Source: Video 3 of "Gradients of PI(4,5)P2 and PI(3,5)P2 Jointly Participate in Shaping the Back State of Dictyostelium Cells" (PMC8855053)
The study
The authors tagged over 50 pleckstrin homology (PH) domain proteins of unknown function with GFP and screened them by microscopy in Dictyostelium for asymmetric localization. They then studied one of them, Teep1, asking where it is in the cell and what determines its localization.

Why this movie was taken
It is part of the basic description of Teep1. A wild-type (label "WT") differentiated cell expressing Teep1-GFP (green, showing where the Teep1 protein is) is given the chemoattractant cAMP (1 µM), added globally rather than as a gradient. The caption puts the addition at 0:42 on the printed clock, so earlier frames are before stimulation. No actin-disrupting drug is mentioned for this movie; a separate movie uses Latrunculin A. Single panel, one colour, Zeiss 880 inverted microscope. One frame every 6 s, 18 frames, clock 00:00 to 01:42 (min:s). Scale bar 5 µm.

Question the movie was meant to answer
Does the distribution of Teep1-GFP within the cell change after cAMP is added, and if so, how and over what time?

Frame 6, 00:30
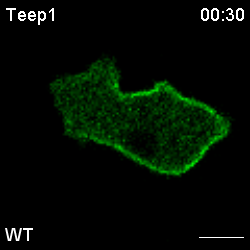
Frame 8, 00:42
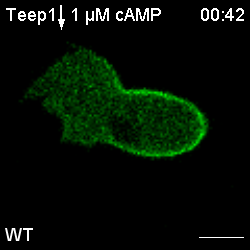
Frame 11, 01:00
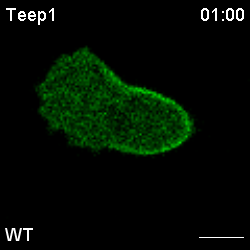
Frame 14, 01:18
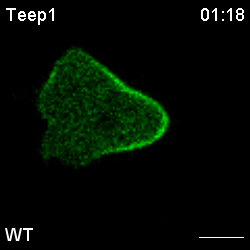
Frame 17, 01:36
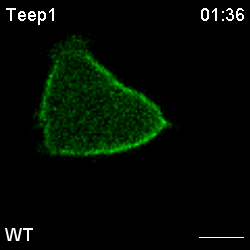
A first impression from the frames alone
CAMP causes near-complete, self-ending release of Teep1 from the rear and sides. Seen: the rim-to-cytosol ratio at the rear falls from about 2.3 at 00:42 to 1.1 at 00:48 while the cytosol brightens. The ratio is back to 2.0 by 01:00 and 2.3 by 01:12. Opposite changes in rim and cytosol point to translocation rather than bleaching. Established: uniform cAMP activates receptor signalling that adapts, and it transiently detaches the rear protein PTEN. Inference: a brief, cell-wide front-like state removes Teep1's binding site. It is unusual that almost all the rim goes, including the flank that kept Teep1 beside a spontaneous pseudopod. This is the movie's intended result, so the novelty lies mainly in its speed and completeness.

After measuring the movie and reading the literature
Attractant briefly strips Teep1 off cell membrane
In the one crawling cell of this movie, adding the attractant cAMP moved most of a back-and-side protein from the membrane into the cell interior within about six seconds, and it began to return to the rear 18 seconds after addition, as the source paper already reports and plots.

A crawling Dictyostelium cell keeps Teep1 on the membrane of its back and sides and off its pseudopods. The first reader saw nearly all of it leave after cAMP and come back. In the single cell of this movie that is right, with one narrowing. The rear rim was 2.14 times as bright as the cytosol in the arrow frame, 1.04 six seconds later, 1.80 at 18 s and 2.08 at 30 s. A second measure gives 2.58, 1.34, 2.14 and 2.71, where a simulated evenly filled cell reads 1.05. So the rear loses about 70-80% of its excess, not all, and a faint rim stays visible. The cytosol brightens as the rim dims, so this is movement and not bleaching.

What cannot be tested here comes first: there is no membrane marker, no signalling reporter and no buffer-only control that I could find. Against a clean reading, the clear-rimmed share of the outline had already dropped from 0.76 to 0.53 by the arrow frame, while a spontaneous pseudopod was spreading, and in-plane brightness rose 17% in the release frame.

The event repeats in 1 of 1 other cAMP movie, a round cell without actin filaments (3.15 to 1.15 in 6 s, 2.50 by 30 s), which argues against shape change and actin. In the unstimulated Video 1 cell the rear stays at 2.78 or more in 10 of 11 frames by the same measure, the exception being a frame cut by the image edge. Adding rapamycin in Video 5 caused no loss in the next two frames, which weakly counters an addition artefact.

The paper reports it: leaving in 5-10 s, returning in about 30 s, this same cell in Fig 1G and 11 cells in Fig 1I. Folic acid and the N-terminal fragment do likewise. Another paper that I opened in passages shows PTEN and CynA leaving the membrane after uniform cAMP. Completeness, including the flank, is therefore what is expected of a back protein and not unusual.

A cell-wide front-like state is the best inference but unseen. The lost binding site is not simply PI(4,5)P2, whose reporters hardly move; the paper points also to PI(3,5)P2 and its phosphatase Mtm6, which reaches the membrane at 6 s and whose loss weakens Teep1 release.

All that is left unreported is that the rear refilled before the former front, in one cell whose front was already bare. Low interest.

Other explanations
(1) Focus shift or flow on adding liquid, about 3%. For: in-plane total +17% in the same frame; no buffer-only control. Against: outline and nucleus persist, the LatA cell at near-constant outline repeats it, and rapamycin addition in Video 5 gave no loss in the next two frames. (2) Bleaching, <1%: cytosol brightens and rim recovers. (3) Spontaneous pseudopod draining Teep1, about 2% as main cause, but plausible contributor to the early rise: rim share and cytosol were already moving by 00:42. Against: in Video 1, pseudopods come and go with the rear at 2.78 or higher in 10 of 11 frames. (4) Actin-cortex contraction or disassembly, about 2%: the response persists in LatA (1 of 1 cell here, n=12 in Fig 1J). (5) PI(4,5)P2 loss alone as mechanism, about 5%: for, Teep1 binds it and its depletion lowers Teep1 rim ratio to about 2.3; against, that loss is partial and takes minutes, and PI(4,5)P2 reporters show minimal translocation.

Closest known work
PMC8855053 (source; passages and figures opened): the same event, same cell, and averages; nothing of the main observation is left as new. PMC10689845 (passages opened): nearest other paper; 10 uM cAMP in LatA cells makes CynA and PTEN leave the membrane as PHcrac arrives, both responses adapting; same behaviour, different proteins, immobilised cells. The source cites Iijima and Devreotes 2002 and Iijima 2004 for PTEN (not opened). Abstracts only: PMC6203803 (PIP3 suppresses PTEN membrane binding), PMC7048775 (PI(4,5)P2 stabilises PTEN). Left unreported, and only from 1 cell: the order of return, rear before front.

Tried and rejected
First mask (threshold 12) was too loose and diluted rim means; replaced. In the earlier version Video 1 was compared by a different measure; redone with the same one. A rear-high cytosol gradient just after release (1.34 +/- 0.04 at 00:48 vs 0.97 at 00:42) is not claimed, since 1.22-1.27 recurs at 00:18 and 01:18-01:30 without release. A rear-rim overshoot (108 at 01:18 vs 99.5 at 00:42) is not claimed: the ratio does not exceed its pre-cAMP range (2.75 vs 2.32-3.03).

